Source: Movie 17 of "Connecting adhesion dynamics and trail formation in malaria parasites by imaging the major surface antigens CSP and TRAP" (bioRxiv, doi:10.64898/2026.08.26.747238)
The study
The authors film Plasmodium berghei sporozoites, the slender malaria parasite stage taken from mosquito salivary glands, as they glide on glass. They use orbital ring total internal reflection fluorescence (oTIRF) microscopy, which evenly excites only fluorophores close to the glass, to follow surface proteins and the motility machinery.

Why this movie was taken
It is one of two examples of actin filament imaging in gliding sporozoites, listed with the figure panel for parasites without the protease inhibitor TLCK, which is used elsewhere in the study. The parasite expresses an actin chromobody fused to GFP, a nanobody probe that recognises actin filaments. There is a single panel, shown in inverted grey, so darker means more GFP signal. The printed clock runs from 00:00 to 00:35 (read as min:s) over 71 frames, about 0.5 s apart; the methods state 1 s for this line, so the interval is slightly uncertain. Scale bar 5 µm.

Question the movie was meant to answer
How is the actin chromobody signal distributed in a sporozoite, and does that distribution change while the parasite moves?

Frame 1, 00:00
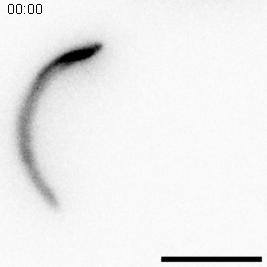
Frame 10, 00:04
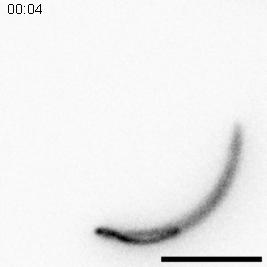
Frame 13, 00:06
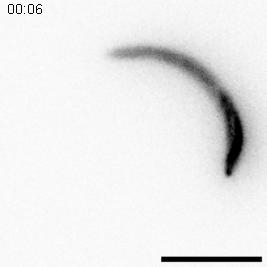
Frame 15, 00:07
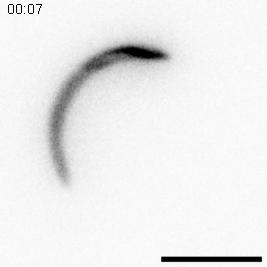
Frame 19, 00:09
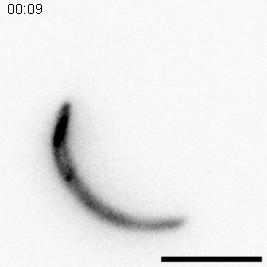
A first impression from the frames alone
The circle tightens and then widens again, and body curvature seems to change with it. The summary called the path nearly the same circle. Rough readings of the outer body edge on the contact sheets show that it changes. The left-to-right span is about 10.9 µm on the first lap (frames 1-13), about 9.2-9.3 µm on the next two, about 8.7 and then 8.3 µm on the tightest laps (about frames 41-57), and about 9.3 µm at the end (frames 61-71). End-to-end distance follows the same order: over 9 µm at 00:03, 7.6-8.1 µm at 00:24-00:26 and 8.5 µm at the end. The tightest laps include the fastest sustained run (frames 51-54, about 7-8 µm/s by the clock). Inference: the crescent is an adjustable bend that sets the path radius, and tighter bending may go with better-coordinated propulsion. Sporozoite curvature is usually attributed to a stable subpellicular microtubule and membrane scaffold, so coupled changes over about 30 s would be notable.

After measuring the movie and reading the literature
A gliding malaria parasite's bend varies slightly
As one malaria parasite circles on glass for 35 seconds, the bend of its body and the size of its circle change together by about 10 percent between laps, largely as expected if the body simply lies along its own track, and there is no sound evidence that tighter bending makes it faster.

A sporozoite on glass circles because it is a curved cell that glides along its own long axis. Does this one change its bend while circling? In the single cell filmed, yes, modestly. Three limits come first: the proposed link to speed failed its test, the differences between laps do not beat a slow-wandering null, and cause cannot be tested here.

Centrelines fitted to all 71 frames have a nearly constant length of about 10.7 µm, so the faint front tip is not being lost. By lap, path radius is 5.0, 4.4, 4.6, 4.1, 4.3 and 4.6 µm, and body radius 4.6, 4.4, 4.4, 4.1, 4.1 and 4.6 µm. Three thresholds agree, and ideal synthetic arcs are recovered accurately. Stage drift cannot bend a body, and the bend does not depend on place around the circle.

The pattern is less tidy than the first reader's. The large first lap includes a brief flattening at frames 5-11 during a slow, non-circular start, and the cell widens again around frames 36-40. The circular-shift test gives p = 0.2.

Body and path curvature correlate at about 0.8 with zero lag. That is close to unavoidable, because a thin body gliding along itself lies on its own track. It does not show that bend sets path. A hint that the front bends before the middle (0.37 at one frame, 0.12 at zero) was not tested for significance. Speed and curvature correlate at 0.3-0.4 (p 0.10-0.22), with nothing left after slow trends are removed. The fast run of about 7 µm/s depends on an interval that the methods contradict.

Of three other cells measured, two change their bend at constant length. Movie 4's CSP-GFP parasite straightens from about 11 to 20 µm radius and recurls to about 6 µm beside its stationary trail, and Movie 5's opens from about 7 to 10 µm. The third, the TLCK-treated cell of Movie 18, holds 7.9-8.8 µm for 77 frames; its later tightening coincides with lost contact and is not counted.

The paper does not measure this. Its introduction says gliding involves no change of cell shape, yet Fig. 2D displays the uncurling cell and Fig. 7A a flattened frame of this one. The nearest opened paper, PMC6669926, calls sporozoites highly flexible and links stronger curvature to tighter circles across mutants. What remains is a lap-by-lap measurement in one cell: real, small and largely ordinary. A surface label, fiducial beads and front-to-rear lag analysis across many cells would be needed to make more of it.

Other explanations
(1) Apical-tip visibility or chromobody redistribution biasing shape: 5 %. Length is nearly constant, fixed-position chord and three thresholds agree, rear fluorescence fraction does not correlate with bend (rho -0.15, p 0.53). (2) Stage drift: cannot bend the body; 3 % for the body effect. The fitted centre moves about 0.9 µm and no fiducial exists here, so drift may add to path spans. (3) Out-of-plane tilt projecting as a different bend: 10 %. Frame 6 is slightly short (10.4 µm against 10.6-10.8 nearby), so it could contribute to the flattening. (4) Substrate irregularity at fixed spots: 5 % as sole cause; bend does not depend on direction around the circle (R2 0.01). (5) Active adjustment of bend that improves propulsion, the reader's inference: 10 %. For it: the two tightest laps have mean steps of 2.45 and 2.85 µm per frame and the last, wider lap 1.73. Against it: the wider third lap is also fast (2.54); speed versus curvature rho 0.30-0.40, p 0.10-0.22 against phase-randomised surrogates; rho -0.04 to -0.08 after removing slow trends. The rivals can act together, so these figures are not exclusive.

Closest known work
Nearest opened: PMC6669926 (passages read): shorter sporozoites of microtubule mutants are more curved and move on tighter paths; calls sporozoites 'highly flexible'. Same: body curvature goes with circle size. Left as new: following both within one wild-type-like cell lap by lap, a change of about 10 %. PMC3402405 (passages read): wild type mostly circles, 16 % meander; IMC1h knockout meanders. Path shape varies; no within-cell body curvature in the passages. PMC4594146 (passages read): track curvature in 10 s intervals in skin differs near vessels; tracks, not bodies. PMC12884444 (passages read): crescent shape, circular tracks, traction at the rear; no time-varying curvature found. PMC8033522 (opened): no curvature result in the passages. PMC3116815 (opened): paths adapt to obstacles; only an abstract passage matched. From memory only, not found by search and so not a test: a collective-migration study on sporozoite mechanical flexibility and a geometrical model with variable curvature, probably nearer precedents.

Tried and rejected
Tighter bend means faster gliding: not significant against surrogates, gone after high-pass filtering. Bend depends on place on the circle: no. Rear actin signal tracks bend or speed: no (rho -0.15 and -0.08). A smooth tighten-then-widen programme: not separable from slow wandering (shift null p 0.2). Segmentation bias: not supported. Brighter frames (total signal up about 1.2- to 1.5-fold at 4, 13, 15, 19, 30, 36, 46, 51, 56, 59, 68) suggest an illumination or timing irregularity, which makes single-frame speeds less safe. Movie 18 as a repeat: withdrawn, because its tightening comes with loss of visible length.

